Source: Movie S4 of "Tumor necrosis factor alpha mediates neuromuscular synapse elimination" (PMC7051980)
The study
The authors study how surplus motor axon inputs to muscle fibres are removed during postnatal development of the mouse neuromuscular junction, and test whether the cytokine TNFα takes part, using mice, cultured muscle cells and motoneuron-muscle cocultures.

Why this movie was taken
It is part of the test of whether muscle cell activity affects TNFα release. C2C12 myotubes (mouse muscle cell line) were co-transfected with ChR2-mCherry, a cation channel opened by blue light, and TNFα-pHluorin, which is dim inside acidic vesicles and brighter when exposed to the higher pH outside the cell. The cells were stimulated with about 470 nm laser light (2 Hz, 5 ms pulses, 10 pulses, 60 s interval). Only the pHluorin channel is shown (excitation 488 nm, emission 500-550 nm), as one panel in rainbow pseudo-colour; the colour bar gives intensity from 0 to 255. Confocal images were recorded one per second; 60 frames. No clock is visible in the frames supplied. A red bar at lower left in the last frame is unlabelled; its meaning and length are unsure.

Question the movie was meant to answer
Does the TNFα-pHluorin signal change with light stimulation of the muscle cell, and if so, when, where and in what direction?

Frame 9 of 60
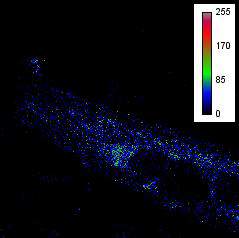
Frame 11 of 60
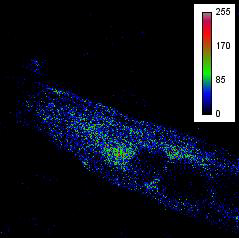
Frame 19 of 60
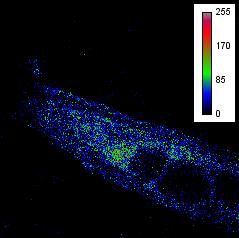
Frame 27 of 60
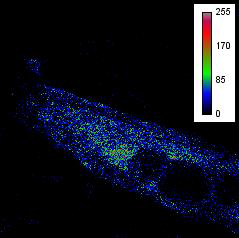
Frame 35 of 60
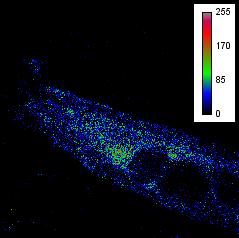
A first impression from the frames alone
The TNFα-pHluorin rise has the outline of the light, not of the cell. Frames: the signal is at baseline in frame 9 and strongly raised in frame 11. The raised zone ends abruptly across the fibre although reporter is visible beyond it. Notes from the companion recording (not shown here): ChR2-mCherry loses more than half its signal at the same step within the same limits, and the rise follows mCherry loss better than the prior amount of TNFα-pHluorin. Knowledge: depolarisation and calcium usually spread well beyond a lit patch of myotube. Inference: a green product of bleached mCherry, relief of energy transfer, or another local light effect may supply much of the rise. Release confined to lit membrane remains possible.

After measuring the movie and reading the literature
Green "release" signal may be bleached red tag
In the one muscle cell shown, the green signal read as TNFα release rises only inside the blue-lit strip and in step with how much red tag was bleached there, and one further cell carrying a calcium reporter shows the same limit, so part or most of the rise may come from light acting on the red tag, though the deciding control was not available.

The control that would decide this, ChR2-mCherry alone imaged in green, was not available, and one reported control speaks against my reading. What follows is a strong pattern in two cells with an inferred cause.

TNFα-pHluorin should brighten when vesicles open to the outside. In this myotube, activated through blue-light-gated ChR2-mCherry, green rises in one step between frames 10 and 11 and then stays nearly flat. In 1 of 1 such cell on film, the rise takes the shape of the light: +16.5 units inside a strip across the fibre, and nothing measurable just beyond its right border, where reporter is visible. The tip is too dim to test well. The same strip loses over half its mCherry in Movie S3. Inside it, gain follows mCherry loss (r=0.87) better than prior pHluorin (0.57), and this holds where the display is not clipped (0.66 against 0.13, n=103). Simulated rises that merely multiply existing pHluorin, clipping included, give the opposite ranking. The gain fills the section without rim excess, although the legend places it on the membrane.

In one further cell (Movies S1/S2), the calcium sensor GCaMP6f also steps up, does not decay over 25 frames, and stops where mCherry bleaching stops (207.6 against 208.1 px). Calcium would be expected to spread and fade. A speck off the fibre loses red and gains green at the same step; its identity is unknown.

Several results count against a simple product of bleached mCherry. The authors report no YFP rise with ChR2-mCherry, which a bright, bleaching YFP might mask. In the GCaMP cell, gain tracks mCherry loss only moderately (0.56-0.68), less well than starting GCaMP (0.69-0.71) and best with mCherry remaining (0.93), possibly because the first frames are saturated; unlit parts also dim slightly at the step. Their other control, RFP with TNFα-pHluorin, showed no rise, but it lacks ChR2-mCherry and its RFP is listed separately from mCherry. Because ChR2 carries the mCherry, local release scaled to ChR2 stays possible.

I put an optical origin for most of this step at about 0.6. The nearest paper opened describes blue light faking ChR2 responses through R-GECO1; mKO turning green is a second precedent. What is new is the lasting green step matching ChR2-mCherry loss in two cells. The paper draws the lit area but does not discuss the match. Its potassium blots and nerve stimulation do not depend on this step, so TNFα release from active muscle is not refuted.

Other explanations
1) True TNFα-pHluorin exposure confined to lit membrane and scaled by ChR2 (about 0.22 as main source). For: the paper reports no rise with RFP + TNFα-pHluorin and no YFP rise; ChR2 amount is inseparable from mCherry loss; KCl blots and nerve-stimulated muscle support TNFα release independently. Against: gain stops at the light's limit where reporter is visible; no rim excess; GCaMP6f has the same outline; RFP control lacks ChR2-mCherry altogether, and Methods list pCAGGS-RFP separately from pCAGGS-mCherry, so it probably does not test mCherry. 2) Relief of energy transfer to mCherry (about 0.06). For: bleaching an acceptor raises its donor. Against: gain should scale with prior pHluorin; data and clipping simulation oppose this. 3) Other local light effect, e.g. pH change (about 0.12). Photoactivation of pHluorin alone is opposed by the RFP control as reported. 4) Drift, focus, splice or rescaling: rejected for S4, where unlit parts do not change; in S2 a small baseline drop is present but opposite in sign to the cell's rise.

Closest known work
Nearest: PMC3586699 (passages opened). Blue light photoactivates the red calcium sensor R-GECO1 and mimics ChR2-evoked signals; authors warn published responses may be artefacts for lack of opsin-free controls. Same: stimulation light changes a red protein and fakes a response. Differs: red-channel rise decaying in about a second, not a lasting green rise. PMC1995760 (passages opened): intense 436 nm light converts mKO to a stable green form; differs in protein. PMC11543600 (passages opened): red dyes blue-shift during confocal bleaching; dyes, not proteins. PMC6392149 (search opening only): converted Hoechst mimics recruitment in the irradiated area. PMC8775990 (passages opened): mCherry bleaching; no green product in the passages. Left as new: a green, lasting, light-shaped step matching ChR2-mCherry loss, in one pHluorin cell and one GCaMP6f cell.

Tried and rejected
Clipping as the cause of the correlations: tested by high-baseline subset and simulation, does not explain them. Decoding error: order survives raw RGB in S4 and a separate colour path in S2. Edge broadening to identify the carrier: both edges widen (left green sigma 4.7 to 8.7, red 3.7 to 7.2 px), uninformative because weak green is clipped. Rise time: not resolvable; the 5 s light period falls between frames 10 and 11. Rim excess: none, but the outer 1-3 px are clipped. Supplementary figure images: refused. Searches for a green mCherry product found none; they cover titles and abstracts only.

